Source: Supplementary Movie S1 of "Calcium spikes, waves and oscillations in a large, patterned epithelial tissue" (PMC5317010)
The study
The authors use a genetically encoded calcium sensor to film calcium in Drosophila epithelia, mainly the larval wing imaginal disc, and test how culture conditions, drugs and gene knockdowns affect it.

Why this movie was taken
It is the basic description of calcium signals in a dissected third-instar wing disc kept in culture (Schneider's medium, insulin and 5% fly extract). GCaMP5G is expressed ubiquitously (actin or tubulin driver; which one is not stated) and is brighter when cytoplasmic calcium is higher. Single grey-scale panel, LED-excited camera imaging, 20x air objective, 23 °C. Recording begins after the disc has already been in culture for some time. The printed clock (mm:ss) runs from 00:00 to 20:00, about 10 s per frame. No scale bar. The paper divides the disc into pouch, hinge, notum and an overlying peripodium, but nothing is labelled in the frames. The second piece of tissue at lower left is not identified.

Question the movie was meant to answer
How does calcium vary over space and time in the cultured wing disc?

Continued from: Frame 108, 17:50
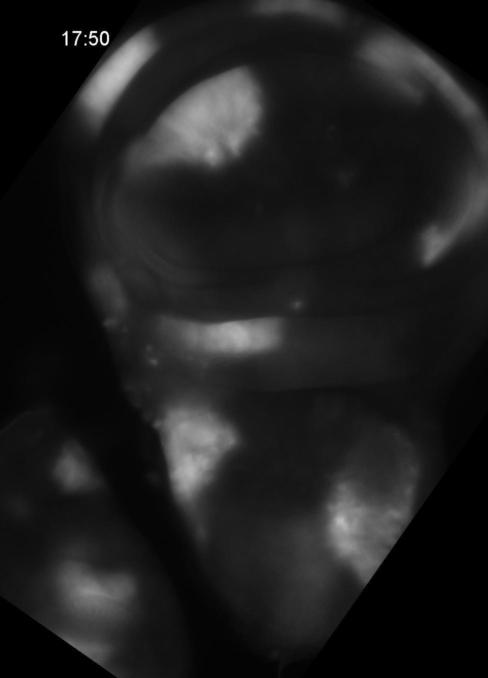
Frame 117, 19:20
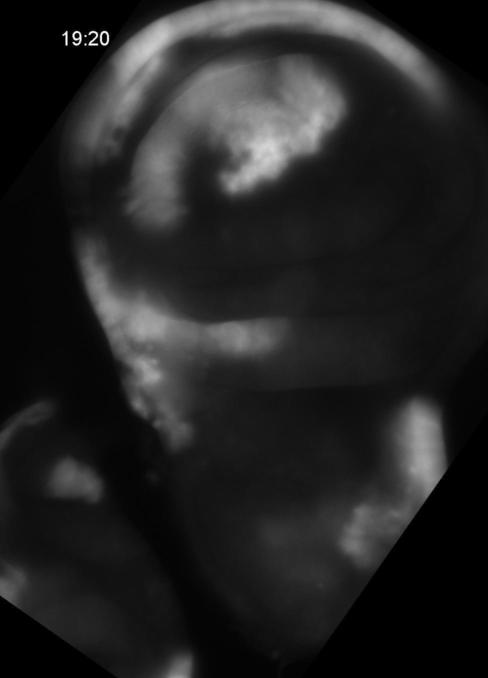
Fourth-round calcium is advancing through the pouch as two arms, while recovery begins between them. One arm runs along the margin toward the hinge and the other turns inward behind a high leading rim. Small gaps open among the ragged inner-edge cells by 18:40 and widen into a notch reaching cells that were high at 18:20. The first-recruited area is still high, though dimmer at the margin, about two minutes after the patch formed. Active time therefore varies more than my 80–90 second estimate suggested, probably with local IP3 supply or clearance. The third round's last arm, outside the pouch rim, disappears by 18:40.

Around the pouch, separate disc-edge patches join by 19:00 into one long arc, still divided from the pouch by quiet cells. A focus near the hinge at 18:00 spreads and meets the long-lived hinge strip by 18:20; activity then extends along the flank toward the notum, where the former patch is recovering. On the opposite notum flank, calcium advances toward the hinge as trailing cells fall quiet.

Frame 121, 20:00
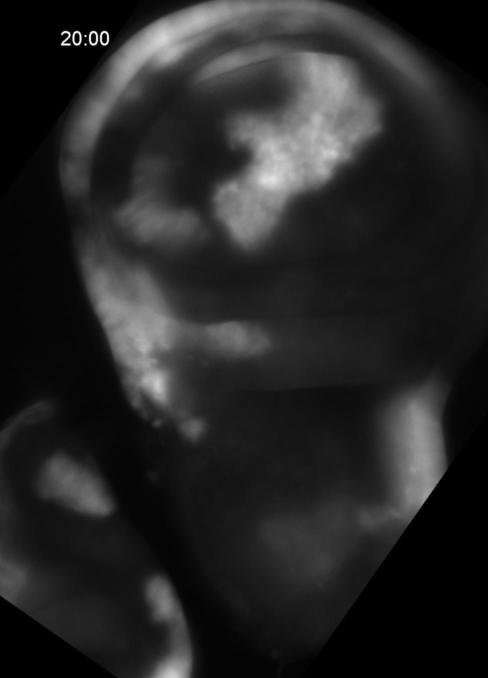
The fourth round of calcium in the pouch is splitting into two travelling domains as the cells that fired first recover. Calcium falls in the area joining the two arms, separating them by about 19:40 and leaving only a thin high rim at the pouch margin. This area stayed high for more than two minutes, so clearance was slow but still followed firing order. The margin arm loses its tail while its tip turns inward. The inner arm recruits quiet cells toward the hinge and across the pouch, and by 20:00 only a narrow quiet strip separates the two tips.

The disc-edge arc fades at its far end as it extends toward the hinge. Flank cells there broaden their activity toward the pouch and keep a short, slowly shrinking tail toward the notum. The opposite notum band reaches the hinge as its trailing group shrinks.

Over 20 minutes, calcium never settles: local foci, probably IP3-driven, repeatedly launch waves that merge, stop at most of the hinge fold, pass the pouch rim at one end and leave recovering cells behind, with each region on its own schedule.

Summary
The wing disc epithelium behaves as an excitable sheet. Local foci raise cytoplasmic calcium and recruit neighbours, and the cells behind the front return to low calcium. In other cultured discs, such waves need the IP3 receptor, SERCA and the gap-junction protein Inx2 (PMC4980486), so the likely mechanism is ER release spreading through gap junctions, then clearance and a refractory period; this movie tests none of these steps.

In the pouch, a first round was already under way at 00:00. Its separate fronts merged by 01:50 and filled most of the pouch by 02:50. Recovery opened a central hole from 03:00, leaving islands and activity at both pouch ends at 04:20. A second round built from about 05:50, was recovering from within by 09:20 and faded by 12:10. A third began at about 11:20, crossed the pouch as a band at 14:40, and broke up after 16:00. A fourth began at about 16:50 and was splitting at 20:00.

The hinge, notum and disc edge ran on their own schedules, with some hinge signals lasting many minutes.

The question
Calcium in the cultured disc varies as recurrent intercellular waves rather than staying steady or only flickering in single cells. Foci recruit neighbours over tens of seconds (00:40–01:50, 11:20–13:40, 16:50–17:50), and fronts merge, travel and leave quiet cells behind (03:00–04:20, 08:20–10:20). At a given place in the pouch, calcium stays above half-maximum for about 110 s (median; middle half 80–140 s) and rises again about 340 s after the previous rise. Regions differ: the hinge holds prolonged signals, and the notum forms rings (07:00, 15:30).

The movie answers the descriptive question clearly for this disc. It answers only partly overall: one disc was filmed, widefield blur mixes layers with peripodium, and neither mechanism nor occurrence in vivo is shown.

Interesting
1. Independent pouch foci begin at about 00:50, 05:50, 11:20 and 16:50, some 5 to 5.5 minutes apart and all in nearly the same small place. A few cells with high IP3 production might act as a pacemaker, as modelling of initiator cells suggests (PMC8601605). The second round was also fed by the first wave re-entering recovered tissue. Confidence is moderate, with four starts in one disc. Test: hour-long recordings with mapped origins, and ablation of the origin or local PLC knockdown.

2. Pouch waves stop along most of the hinge fold while calcium runs lengthwise along it (12:10, 14:40), yet at one end of the pouch three successive waves continue past its rim (04:20, 10:20, 16:20). The border may be a barrier with gaps. Confidence is moderate, since depth sharpens these edges. Test: confocal or light-sheet imaging, innexin staining, and IP3 uncaging on each side.

3. The same cells can stay high for very different times: one site near the pouch margin lasted about 80 s in rounds one and three but about 180 s in round two. Active time may follow current IP3 supply or store filling more than fixed position. Confidence is low to moderate, as overlying peripodium could add signal. Test: track single cells across rounds with a ratiometric sensor and an ER calcium sensor.

